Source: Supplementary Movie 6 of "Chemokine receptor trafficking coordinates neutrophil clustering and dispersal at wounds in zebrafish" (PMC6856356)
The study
The authors use live imaging in zebrafish larvae to ask how the chemokine receptors Cxcr1 and Cxcr2 are handled by neutrophils, and how this relates to the way neutrophils move at sites of tissue damage.

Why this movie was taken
It tests the endogenous receptor, without a receptor reporter, using a fluorescent chemokine. Human HEK293T cells expressing Cxcl8a fused to mCherry (magenta) were transplanted above the yolk of larvae at 48 hours post fertilization; larvae were imaged 18-24 h later. There is no wound. Neutrophils express GFP (green, Tg(mpx:GFP)i114). Top row: wild type. Bottom row: cxcr1 null mutant (labelled cxcr1 KO). Left panels: both channels merged. Right panels: magenta channel only, same field. Large magenta cells are the transplant; magenta reports Cxcl8a-mCherry wherever it is. Confocal imaging, one frame every 30 s for 30 min. Scale bar 25 µm.

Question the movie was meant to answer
Do neutrophils near the transplant take up Cxcl8a-mCherry, and does it make a difference whether they have Cxcr1?

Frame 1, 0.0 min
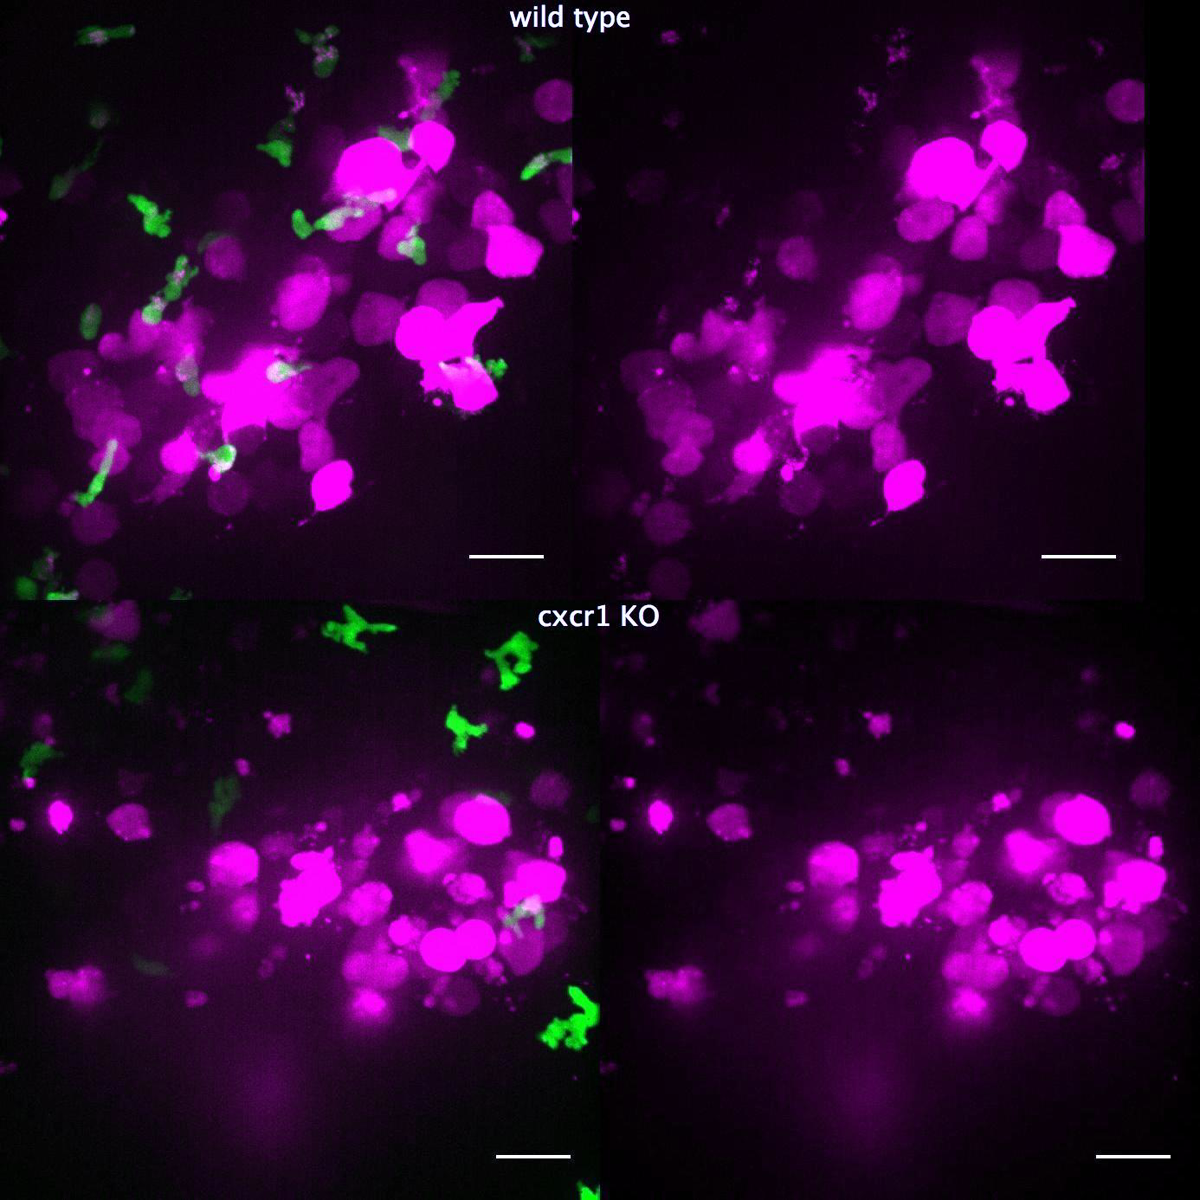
The transplanted HEK293T cells act as an artificial chemokine source in unwounded larvae. They make Cxcl8a-mCherry, and chemokine they secrete can spread and bind extracellular matrix. Neutrophils normally sense Cxcl8 through G-protein-coupled receptors, including Cxcr1 and Cxcr2, which polarise actin assembly and steer crawling. Ligand-bound receptors of this family are commonly phosphorylated and endocytosed, carrying chemokine into vesicles, so mCherry inside a neutrophil can report uptake by its own, untagged receptors. The mutant tests how much of that uptake needs Cxcr1.

In the wild type, neutrophils have already gathered around and among the source cells, many elongated as if crawling. Several, including some clear of the transplant, carry clustered Cxcl8a-mCherry spots matching their GFP-marked bodies, so uptake probably began before filming. In the mutant, the well-resolved neutrophils beside the transplant are branched and bright with GFP but show no obvious mCherry cargo; one overlaps a source cell, where its contents cannot be judged. mCherry-positive fragments also lie around the mutant's source cells without neutrophil GFP, probably transplant debris or material in other phagocytes. Neutrophils could also acquire mCherry by engulfing such debris, and one frame cannot separate this from receptor-mediated uptake. The lower neutrophil number near the mutant's transplant may be chance in a single larva.

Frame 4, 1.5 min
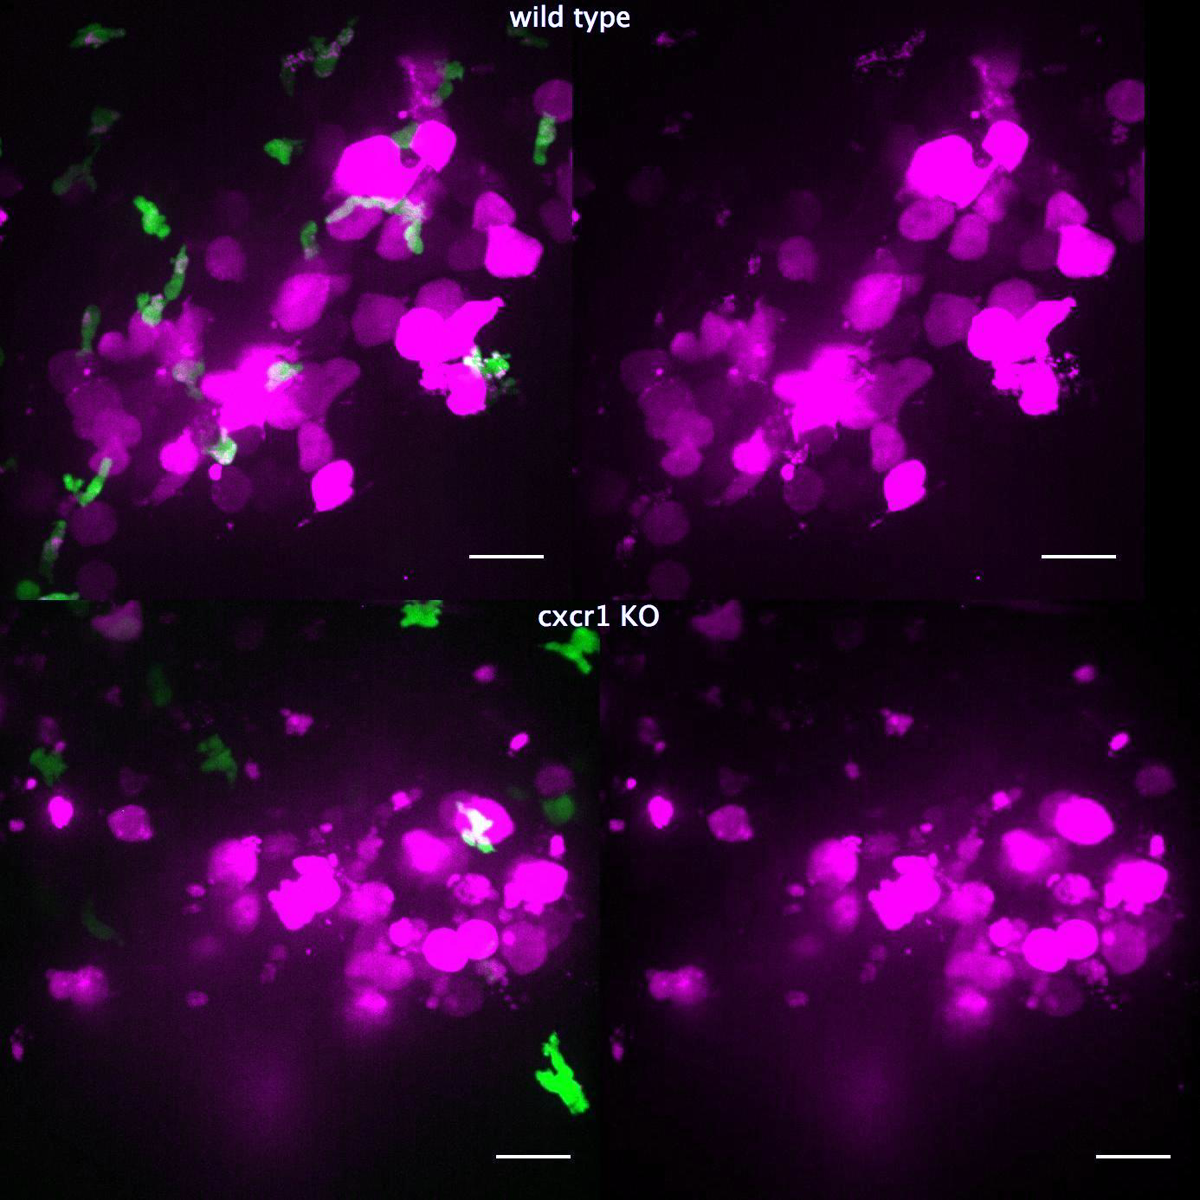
Neutrophils in both larvae are crawling actively, so losing Cxcr1 has not stopped movement or contact with the source. One mutant neutrophil, with no obvious mCherry cargo beforehand, reaches a source cell after about 1 min and lies over it by 1.5 min, having covered roughly 30 µm, mostly in the last minute. Actin-driven protrusions probably pull it forward, perhaps steered by Cxcr2 or other cues, but one approach does not prove chemotaxis. The doubly labelled patch is overlap with the bright source cell, not evidence of uptake; another mutant neutrophil moves among source cells, where its cargo is equally unreadable.

In the wild type, Cxcl8a-mCherry spots move with neutrophils. Above the transplant, a spot-carrying neutrophil crawls about 14 µm until it touches a spot-carrying neighbour, so their spots form one string across both cells. Beside a source cluster, the exposed part of another neutrophil holds few spots at 0 min and many bright ones by 1.5 min as it pulls clear of a source cell. These could be vesicles moving out of its hidden part, or fresh uptake; the overlap hides which. Co-movement favours cargo over matrix-bound chemokine, though engulfed debris remains possible. Loading varies: one strongly GFP-positive wild-type neutrophil shows only faint mCherry.

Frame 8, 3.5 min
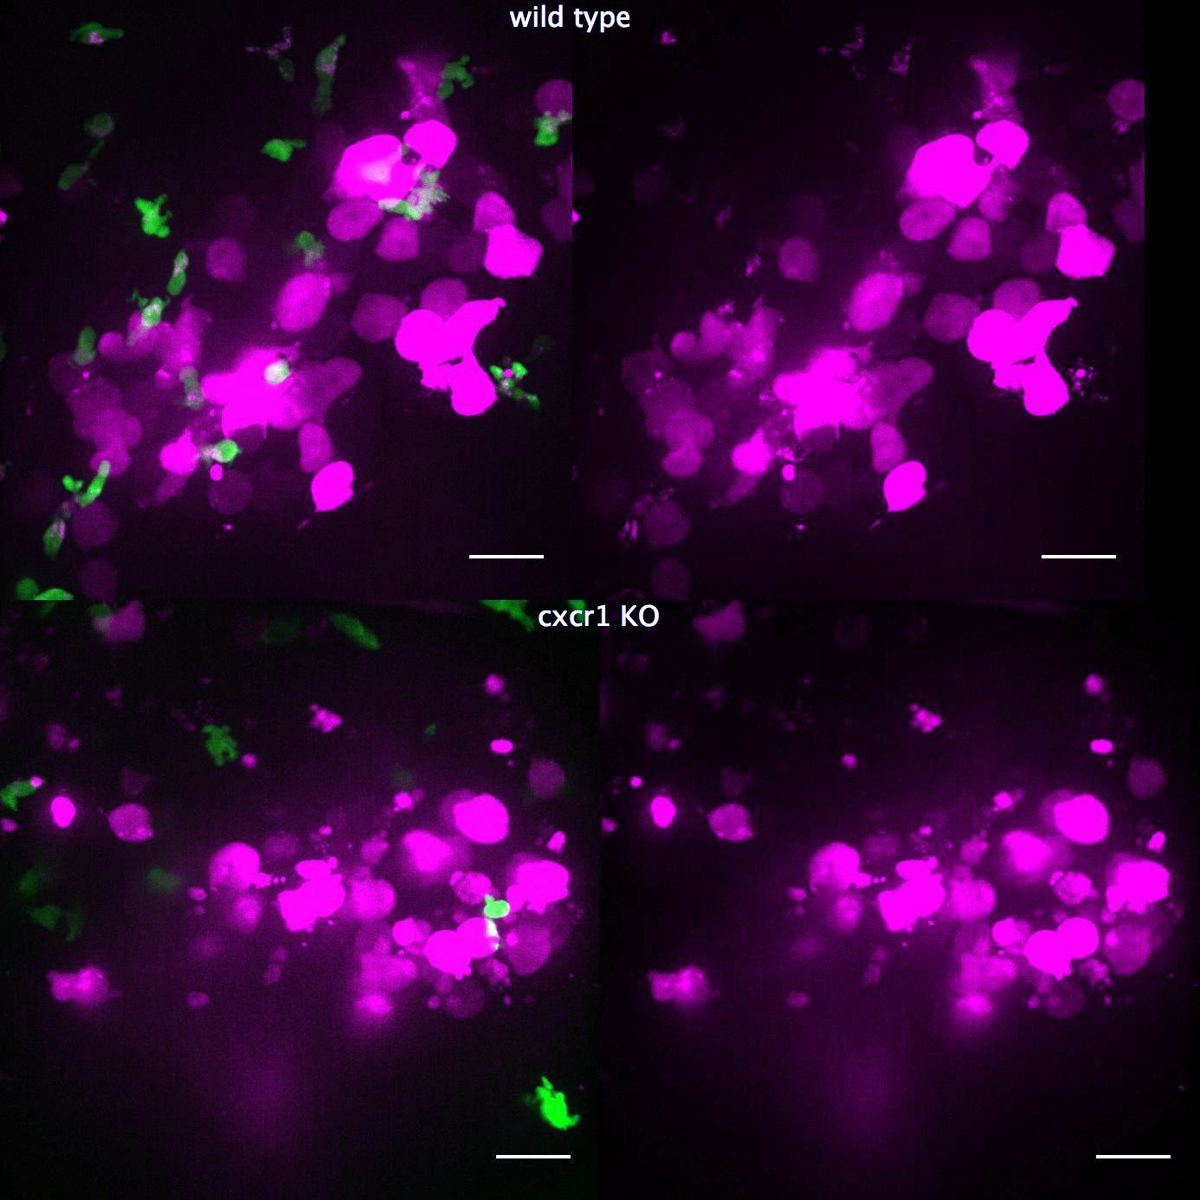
The mutant neutrophil now gives a clearer test of uptake, because it crawls back out of the source cells it was lying over. Within 30 s it stretches off the first source cell, then passes over a smaller one and reaches a touching pair, covering roughly 30 µm in 2 min. The double labelling stays behind wherever it leaves a source cell, and its exposed parts show no obvious mCherry spots. Brief contact with chemokine-making cells therefore does not visibly load it, as expected if uptake needs Cxcr1, though 2 min may be too short and dim cargo could be missed.

In the wild type, a neutrophil pulls away from its source cluster with Cxcl8a-mCherry spots clustered in its body, supporting internalised cargo, probably in endosomes. A round mCherry-positive body about 3 µm across joins it by 3 min, where a dimmer GFP-positive cell lies alongside. That is large for an ordinary endosome and is probably source-cell debris. Neutrophils elsewhere help macrophages clear debris by phagocytosis (PMC6962235), so engulfment may contribute here. Beneath the upper source cells, a long neutrophil shortens against a neighbour. Above the transplant, the two spot-carrying neighbours separate again, each keeping its own spots.

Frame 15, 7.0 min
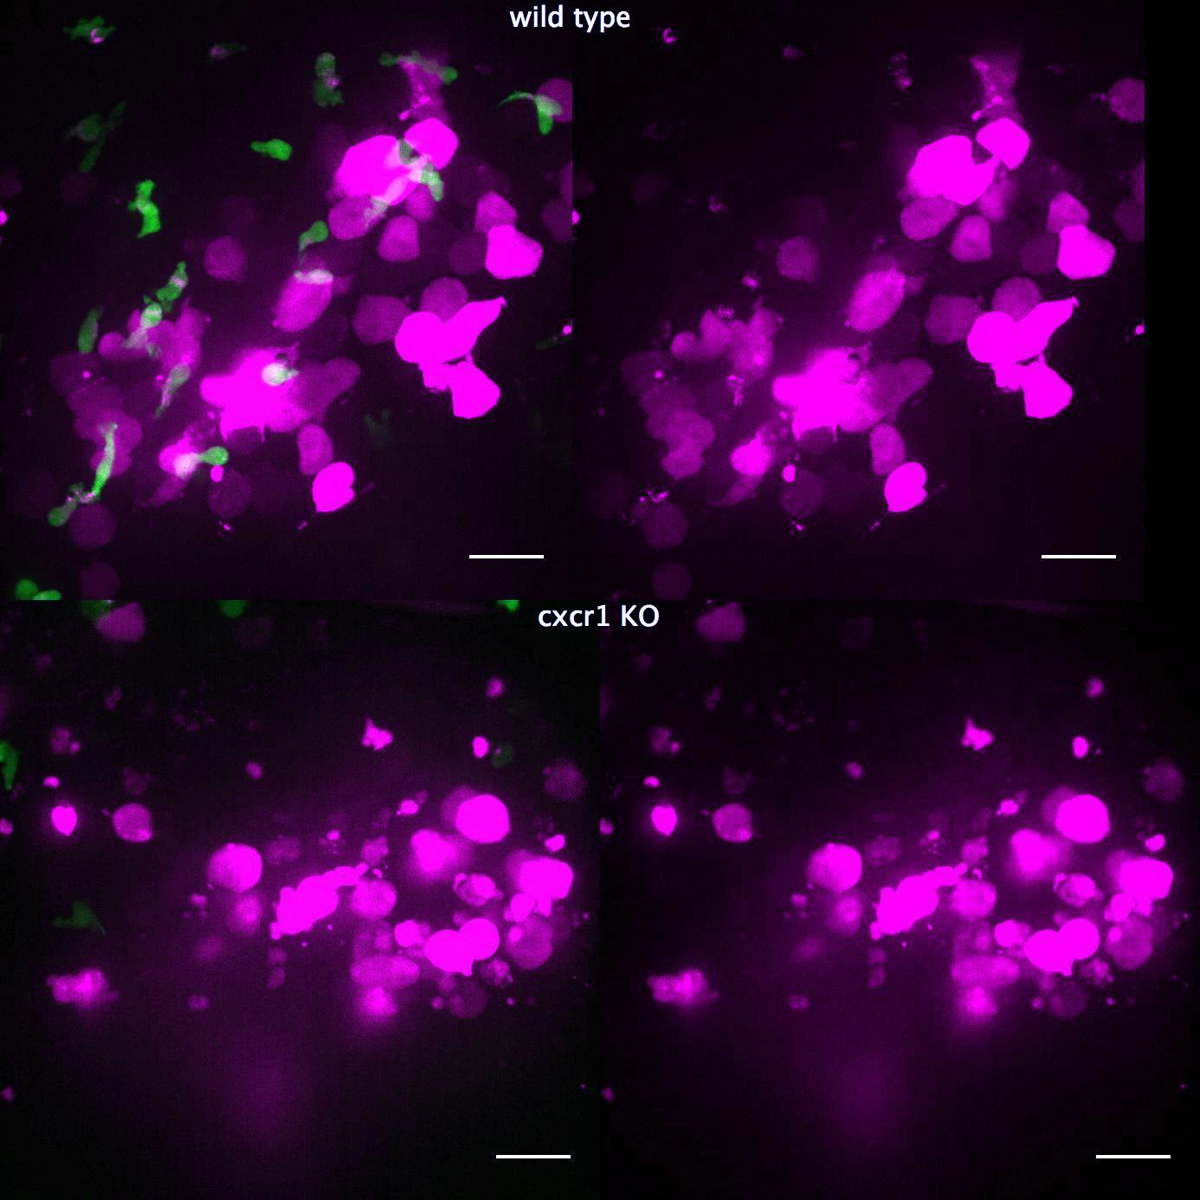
Mutant neutrophils keep moving but none settles at the source. The one followed earlier slides around the touching pair, emerges beyond them by 5 min, then dims and disappears by 7 min, probably by leaving the imaged depth. Pale points in it at 5 min coincide with mCherry-positive fragments already there, so they are not clear cargo. One mutant neutrophil far from the source crawls off a fragment and leaves it behind; faint spots overlap its rear at 4.5 to 5.5 min, the only doubtful case so far. Other mutant neutrophils also fade or leave, so few remain to score.

In the wild type, the neutrophil that pulled away from its source cluster still holds Cxcl8a-mCherry spots at 4.5 min, then its GFP fades and it is nearly gone by 6 min. The round mCherry-positive body and a trail of spots do not fade with it. They travel on with a dimmer GFP-positive cell and reach the edge of view by 7 min. Such material is not fixed to matrix, but here it probably includes engulfed debris, perhaps passed between cells. At the transplant's lower edge, another neutrophil keeps its spots as it crawls.

Wild-type neutrophils still crowd the source; one compact cell hardly leaves its place while others stretch over source cells. Cxcr1 may help retain them, but one larva per genotype cannot show that.

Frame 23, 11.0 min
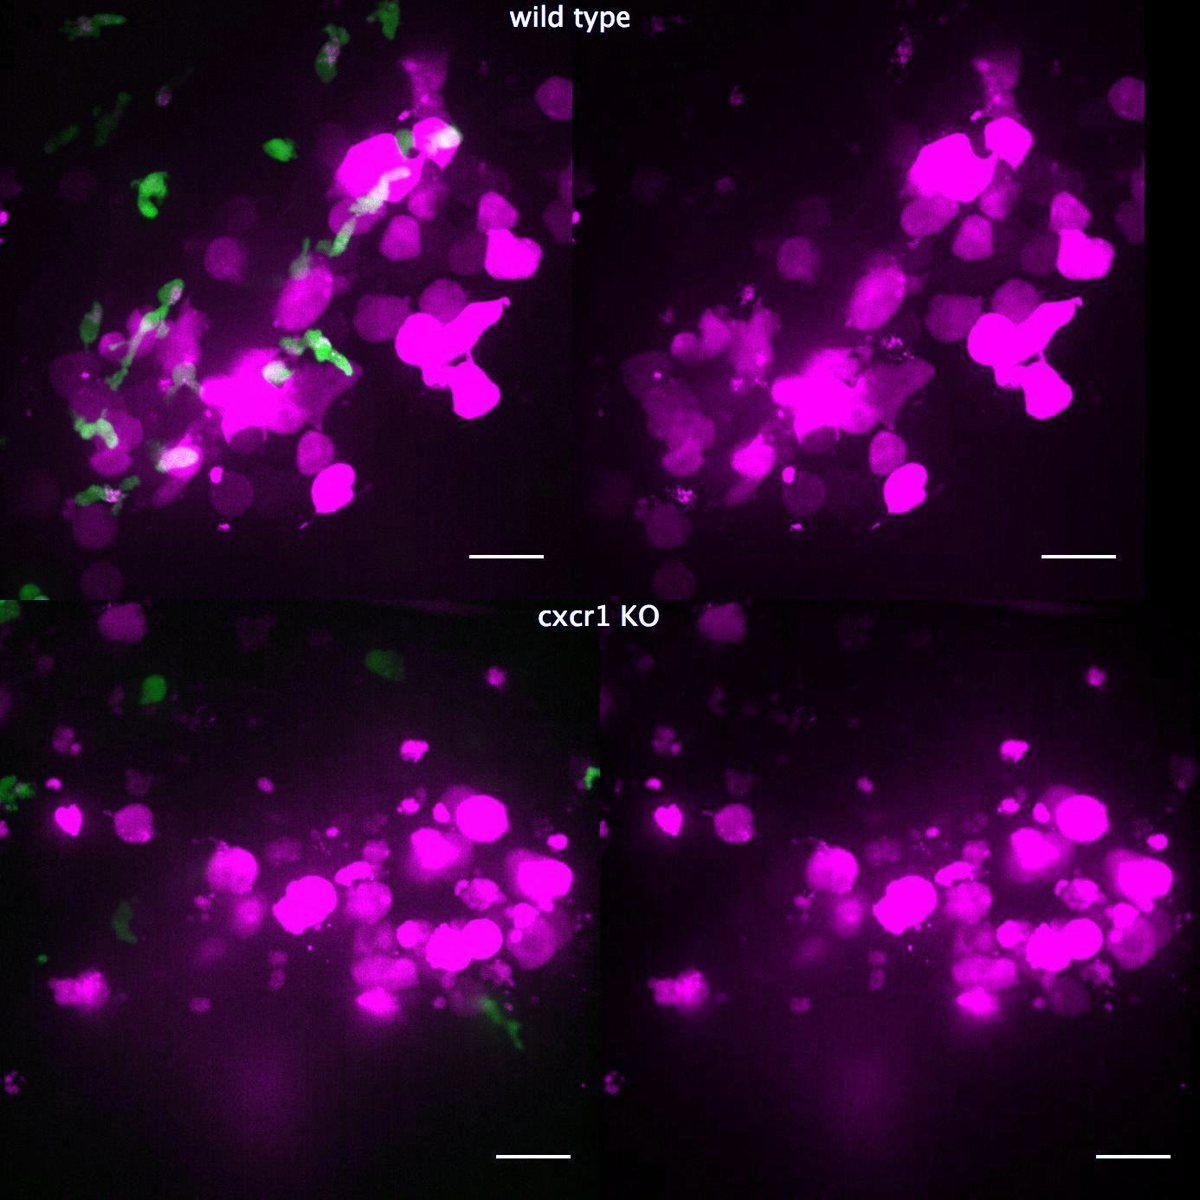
Neutrophils of both genotypes keep reaching the source, but only wild-type arrivals show readable Cxcl8a-mCherry cargo. A wild-type neutrophil rises into the imaged depth by 8.5 min and crawls along the lower source cluster, with distinct spots inside it that it keeps to 11 min. They are present as it comes into focus, so it was probably loaded earlier. Another crosses to the upper source cells, stretching onto them and then compacting. At the transplant's lower edge, spots again travel with their neutrophil, about 10 µm, as expected for cargo in vesicles.

A mutant neutrophil, probably one cell followed through changes in focus, covers roughly 55 µm in 2.5 min to the source's lower margin, without obvious spots. Approach evidently does not require Cxcr1. Cxcr2 may suffice, since Cxcl8a and Cxcr2 were found to guide zebrafish neutrophils to injury (PMC5470028), but other cues could too. Two rounded mutant neutrophils farther away also lack visible cargo, though dimness limits scoring.

A mutant mCherry-positive fragment moves about 13 µm further, making roughly 45 µm since 0 min. It changes shape, carries no neutrophil GFP and outruns a nearby fragment, so a macrophage probably carries it.

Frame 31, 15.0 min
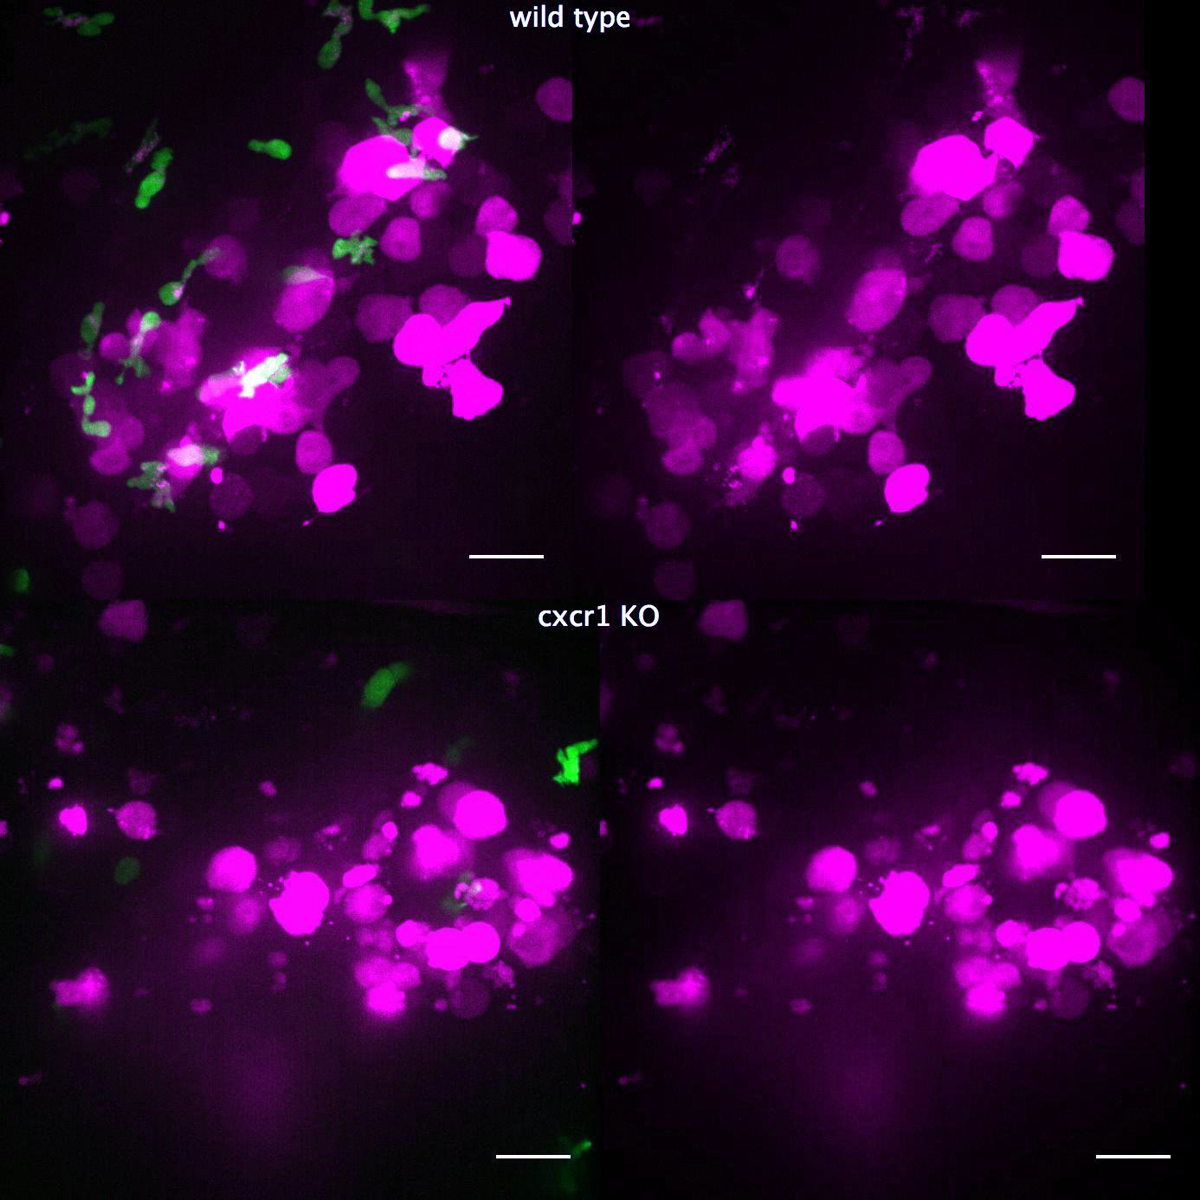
Mutant neutrophils still reach material from the source, and an arrival shows how easily overlap could be mistaken for uptake. By 15 min a dim mutant neutrophil lies against a grainy mCherry-positive cluster within the transplant, but that cluster was already there at 11 min, so the double labelling is not new cargo; the cell could be probing or engulfing debris. A clearer case enters near the source by 14.5 min: this mutant neutrophil is bright with GFP and spreads irregular protrusions, yet shows no obvious Cxcl8a-mCherry spots. Low GFP cannot explain their absence here, though its earlier exposure is unknown. The mutant neutrophil at the lower margin extends over a source cell at 11.5 min; blurred GFP over the touching pair at 12 to 12.5 min is probably the same cell passing out of focus, and it is gone by 13 min. Far from the source, the doubtful mutant neutrophil fades by 13.5 min while faint spots remain in its place, so they may lie outside it.

In the wild type, the spot-carrying neutrophil crawls roughly 20 µm over the lower source cluster and meets the compact cell there by 12 min. At the lower edge, a second spot-carrying neutrophil joins the first, and their spots shift about 15 µm with the pair. Away from the source, neighbouring neutrophils differ in visible cargo, probably reflecting different exposure histories.

